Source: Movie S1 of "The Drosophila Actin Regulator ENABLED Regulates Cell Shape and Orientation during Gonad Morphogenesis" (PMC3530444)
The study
The embryonic gonad is built from two cell lineages, somatic gonadal precursors (SGPs) and primordial germ cells (PGCs). The authors image SGPs live and compare wild-type embryos with mutants of the actin regulator enabled (ena).

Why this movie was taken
It is part of the basic description of wild-type SGP behaviour, here in a living embryo from early stage 13. SGPs carry EGFP fused to the F-actin-binding domain of Moesin, driven by a D-six4 regulatory sequence, which labels the cell membrane (shown in grey, brighter means more signal). The reporter is expressed broadly in the mesoderm earlier and becomes gradually restricted to SGPs during stages 13 to 16, so some signal may come from neighbouring tissue. PGCs have no marker of their own. Single panel, time-lapse two-photon microscopy, 40x water objective, one frame every 2 min; 15 frames in the file. No clock or scale bar is visible in the frames supplied, and which end is anterior is not stated.

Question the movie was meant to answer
What do the SGPs do over this period, in shape, cell extensions and position, and does the outline of the gonad change?

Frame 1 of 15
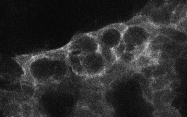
The embryonic gonad is being assembled here from two lineages: mesodermal SGPs, which carry the moesin-EGFP reporter, and unlabelled PGCs. Earlier work shows that SGPs arise as separate clusters in neighbouring parasegments and are joined by PGCs that have migrated out of the gut. The SGP clusters then merge, wrap individual PGCs in thin extensions (ensheathment) and draw the group into a compact, rounded gonad (compaction). These steps need SGP adhesion, including E-cadherin, and presumably actin remodelling, which is why the actin regulator Ena is of interest. This wild-type movie asks how SGPs change shape, extend and move as the gonad forms.

At early stage 13 the SGPs already form a continuous but elongated band, with a taut outer edge along the unlabelled space and a pointed cell at one end. The round, signal-free profiles within it are probably PGCs. SGP membrane runs between several of them as thin strands and brighter wedges where cell borders meet, so ensheathment seems to have begun, though one section cannot show whether any PGC is fully enclosed. An elongated dark profile near the pointed end may hold two PGCs with no SGP membrane between them. At the opposite end the band blends into labelled mesoderm, so the gonad's limit there is uncertain.

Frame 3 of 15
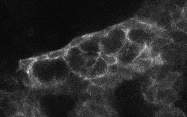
SGPs are remodelling their membranes between the PGCs faster than the gonad changes its overall shape. Over about 4 minutes, the central group goes from broad wedges, through a blurred state, to fine SGP strands meeting at a node among the probable PGCs. These could be newly extended actin-supported sheets pushing between germ cells. However, the dark profiles also change size and neighbours between frames, so a small shift in focal plane could expose sheets that already existed.

The SGPs along the free surface now form a thinner, smoother layer. The two bulges over the PGCs have flattened, and the terminal SGP has lost its sharp point and pulled slightly inward. Cortical tension or tighter SGP-SGP adhesion could probably do this, but the band is not clearly shorter, so compaction is not yet evident. The large profile beside the terminal SGP still shows no membrane crossing it; if it is two PGCs, they remain unseparated in this plane.

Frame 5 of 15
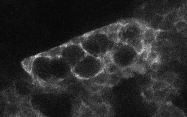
SGPs now fit closely around the central PGCs while the PGC row begins to shorten, the first sign of compaction. Between the upper and lower central PGCs, a short, bright SGP segment gives way within about 2 minutes to a continuous curved strand joining the surface layer to the inner SGP mass. The lower PGC is almost ringed, with its weakest border toward its neighbour on the pointed-end side. An actin-supported SGP sheet probably extended or closed a gap here, but two upper profiles were also replaced by one larger one, so cell rearrangement or a focal shift may contribute. The fine node seen earlier did not persist, which favours a glancing view of sheets over a stable new junction.

The large profile beside the terminal SGP is now notched and two-lobed, supporting two touching PGCs still lacking a complete SGP partition. At the opposite end, the PGC pair moved toward the gonad centre and the PGC row became roughly a tenth shorter over 4 minutes, while neighbouring mesoderm stayed in place. SGP signal there broadened over the upper PGC and blurred the sharp Y-shaped border seen 2 minutes before, so ensheathment did not visibly advance at that end. The terminal SGP is pointed again and has hardly moved.

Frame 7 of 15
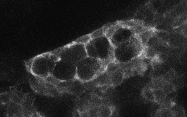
SGPs begin to separate the two PGCs at the pointed end, which supports the earlier reading of the two-lobed profile as two touching germ cells. A faint line crossed it at first. Within the last 2 minutes or so, the terminal PGC became a round profile with SGP membrane reaching in from the free surface and ending in a bright spot, though the border beyond that spot is only a weak line. Another SGP spike rises from the inner side between the next two PGCs but stops short, like a sheet inserting between germ cells, probably driven by actin. A broad SGP band beside the upper central PGC also sharpens into a strand running from the surface to the inner mass.

Ensheathment is not uniformly advancing in this plane: the pair at the opposite end now meets across only a weak border where SGP signal was broader. Because so many borders changed together, a focal shift may account for part of this. Compaction continues, still mainly from the opposite end: its PGC pair and the SGP strand beside it shifted further toward the gonad centre, and the PGC row is nearly a tenth shorter than 4 minutes earlier. The terminal SGP is dimmer and its tip slightly withdrawn.

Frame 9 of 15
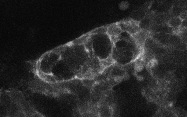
The SGPs at the pointed end are now rounding and drawing inward, so this end has joined the shortening that began at the opposite end. Their border around the terminal PGC moved steadily toward the gonad centre over about 4 minutes while the opposite end stayed nearly in place, leaving a smooth, partly double-layered cap with only a faint tip beyond it. Cortical tension or stronger SGP-SGP adhesion probably drives this, but the shift is about a quarter of a PGC diameter and a tilt of the section could mimic it.

Ensheathment inside is uneven. The weak border between the terminal PGC and its neighbour opened within about 2 minutes: two bright SGP tips now face each other from the outer and inner sides, with a gap between them. The inner spike between the next two PGCs shortened to a nub, so it either retracted or left the plane. Diffuse SGP signal now covers much of the lower central PGC, suggesting a sheet seen face-on. At the opposite end, SGPs occupy much of the upper PGC's place, leaving a small dark remnant above one large profile; PGC displacement or a focal shift could explain this.

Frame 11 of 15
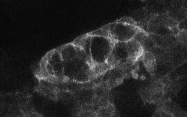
SGPs now wrap several PGCs more completely in this plane. At the pointed end, the SGP tip on the outer side lengthened, and within the last 2 minutes or so a faint strand from the inner side lined up with it, leaving only a small gap between the terminal PGC and its larger neighbour. This fits opposing SGP sheets, probably actin-driven, approaching each other, though the plane could also be nearing the edge of an existing sheet. The upper central PGC is now nearly ringed, its thin SGP strand continuous from the surface layer to the inner mass.

At the opposite end, a dark profile widened over about 4 minutes into a probable PGC, with a curved SGP border beneath it, while diffuse SGP signal spread over the lower PGC. These opposite changes suggest PGCs moving through the plane or a section shift, rather than simple sheet growth.

The terminal SGP layer is thicker, with a bright corner, because the border of the terminal PGC moved inward while the gonad's outer limit barely did. The PGC row therefore shortened a little further, although the surface layer bulges over PGCs again.

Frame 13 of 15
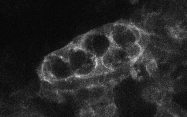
The SGPs are fitting more tightly around PGCs that now pack closer together, consistent with continuing compaction. The large profile beside the terminal PGC became smaller and rounder inside a bright SGP cup. The lower PGC at the opposite end extended toward it within about 2 minutes behind a new curved border, leaving only a narrow SGP wedge between them; the PGC probably shifted toward the gonad centre, or another PGC entered the plane beside it. The terminal SGPs lost their bright corner and form a rounded cap, and the surface layer lies smoother over the PGCs. Cortical tension and SGP-SGP adhesion probably contribute, though the end has drawn in only slightly.

Ensheathment is reversible in this plane. The SGP strand beside the terminal PGC looked nearly continuous after about 2 minutes, then disappeared, leaving a blunt outer wedge and broad PGC-PGC contact: the sheet may have retracted, or the section moved past its edge. The SGP border between the two PGCs at the opposite end also weakened, and the upper central PGC lost its fine side strand, so a focal shift remains likely.

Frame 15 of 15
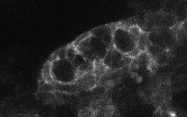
SGPs now enclose the terminal PGC and the upper PGC at the opposite end almost completely in this plane. The terminal PGC rounded within about 2 minutes as a fine border reappeared beside it, then lay inside a clear SGP cup. At the opposite end, the weak border between the paired PGCs became a continuous curved strand. SGP sheets probably re-extended, supported by actin, so the earlier loss of these borders need not mean ensheathment had failed.

The terminal PGC's neighbour, however, dwindled to a small remnant among SGP membrane and tiny ringed profiles, while the upper central profile broadened. A PGC is unlikely to shrink that fast, so PGC movement or a focal shift contributes.

The terminal SGP cap thickened into separate outer and inner layers as the PGC border moved inward, yet the outer limit hardly moved. Over the movie, SGPs remodel actively and round the pointed end, while the PGC row becomes nearly 30% shorter as both ends draw in. Compaction has therefore begun, but the gonad is still elongated rather than spherical, and a tilting section could exaggerate the shortening.

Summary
Somatic gonadal precursors (SGPs) build the gonad by covering its surface and sending thin membrane sheets between germ cells. At 0 min, SGPs formed an elongated band with a pointed end around round, unlabelled profiles, probably PGCs. By 8 min, they had a straighter surface layer and curved borders close around the central PGCs. By 16 min, the pointed end had become a rounded SGP cap, with opposing membrane tips between its PGCs. Borders sharpened, broke and reappeared through 20-28 min, so ensheathment was dynamic rather than steadily advancing in this plane. By 28 min, a nearly complete cup enclosed the terminal PGC.

The span occupied by PGCs shortened by nearly 30%, and the SGP envelope by about a quarter, which indicates moderate compaction. Both ends contributed in turn: PGCs at the end beside labelled mesoderm moved inward first, by about 12 min, and the pointed end drew in mainly afterwards. Actin-supported protrusion, cortical tension and SGP-SGP adhesion probably drive these changes, but the reporter does not measure force or adhesion. Focal shifts could explain some changes, especially PGC profiles that suddenly change size.

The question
The movie answers partly. SGPs appear to extend thin processes around and between PGCs (frames 5, 11 and 15), but a single plane cannot separate true extension and retraction from sheets crossing the focus, nor prove full enclosure. Surface SGPs flatten into a smooth layer, and terminal SGPs change from a point (frames 1 and 5) to a rounded cap (frames 9 and 15). These terminal cells shift toward the gonad centre by about one PGC diameter, part of which is loss of the point. The PGC limit at the opposite end moves in by about two-thirds of a PGC diameter, with a smaller shift of the SGP border behind it. Individual SGPs cannot be tracked. The outline becomes shorter and blunter, modestly but progressively, over 28 min. It is not yet a compact sphere, and section tilt could exaggerate the shortening.

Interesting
1. The two ends converge at different times: PGCs beside labelled mesoderm move inward during frames 3-7, then that end nearly stops while the pointed end moves in (frames 7-15). Earlier 3D imaging described SGPs moving symmetrically toward a central focus from stage 13 [PMC1885258]; this gonad may reach that result in two steps. Confidence is moderate, because PGCs entering or leaving the plane affect the apparent limits. Tracking SGP nuclei at both ends in 3D would test this.

2. The SGP cap thickens into separate outer and inner membrane layers (frames 9 and 15). Terminal SGPs may be gathering as they pull inward, or one SGP may be seen with both its surfaces. Confidence is moderate for the thickening, low for the cause. Mosaic SGP labelling with a nuclear marker, imaged in z-stacks, would distinguish these.

3. Small, bright rounded bodies lie beside the inner side of the end next to the mesoderm (clear in frames 9-13, fainter in frame 15). They could be blebs, dying-cell fragments or debris-carrying macrophages. If this end is posterior and the embryo female, they could also be dying male-specific SGPs, which strongly express Six4 and, in females, undergo apoptosis behind the gonad [PMC1885258]. Confidence is low. A sex marker, a caspase reporter and a haemocyte marker would separate these possibilities.

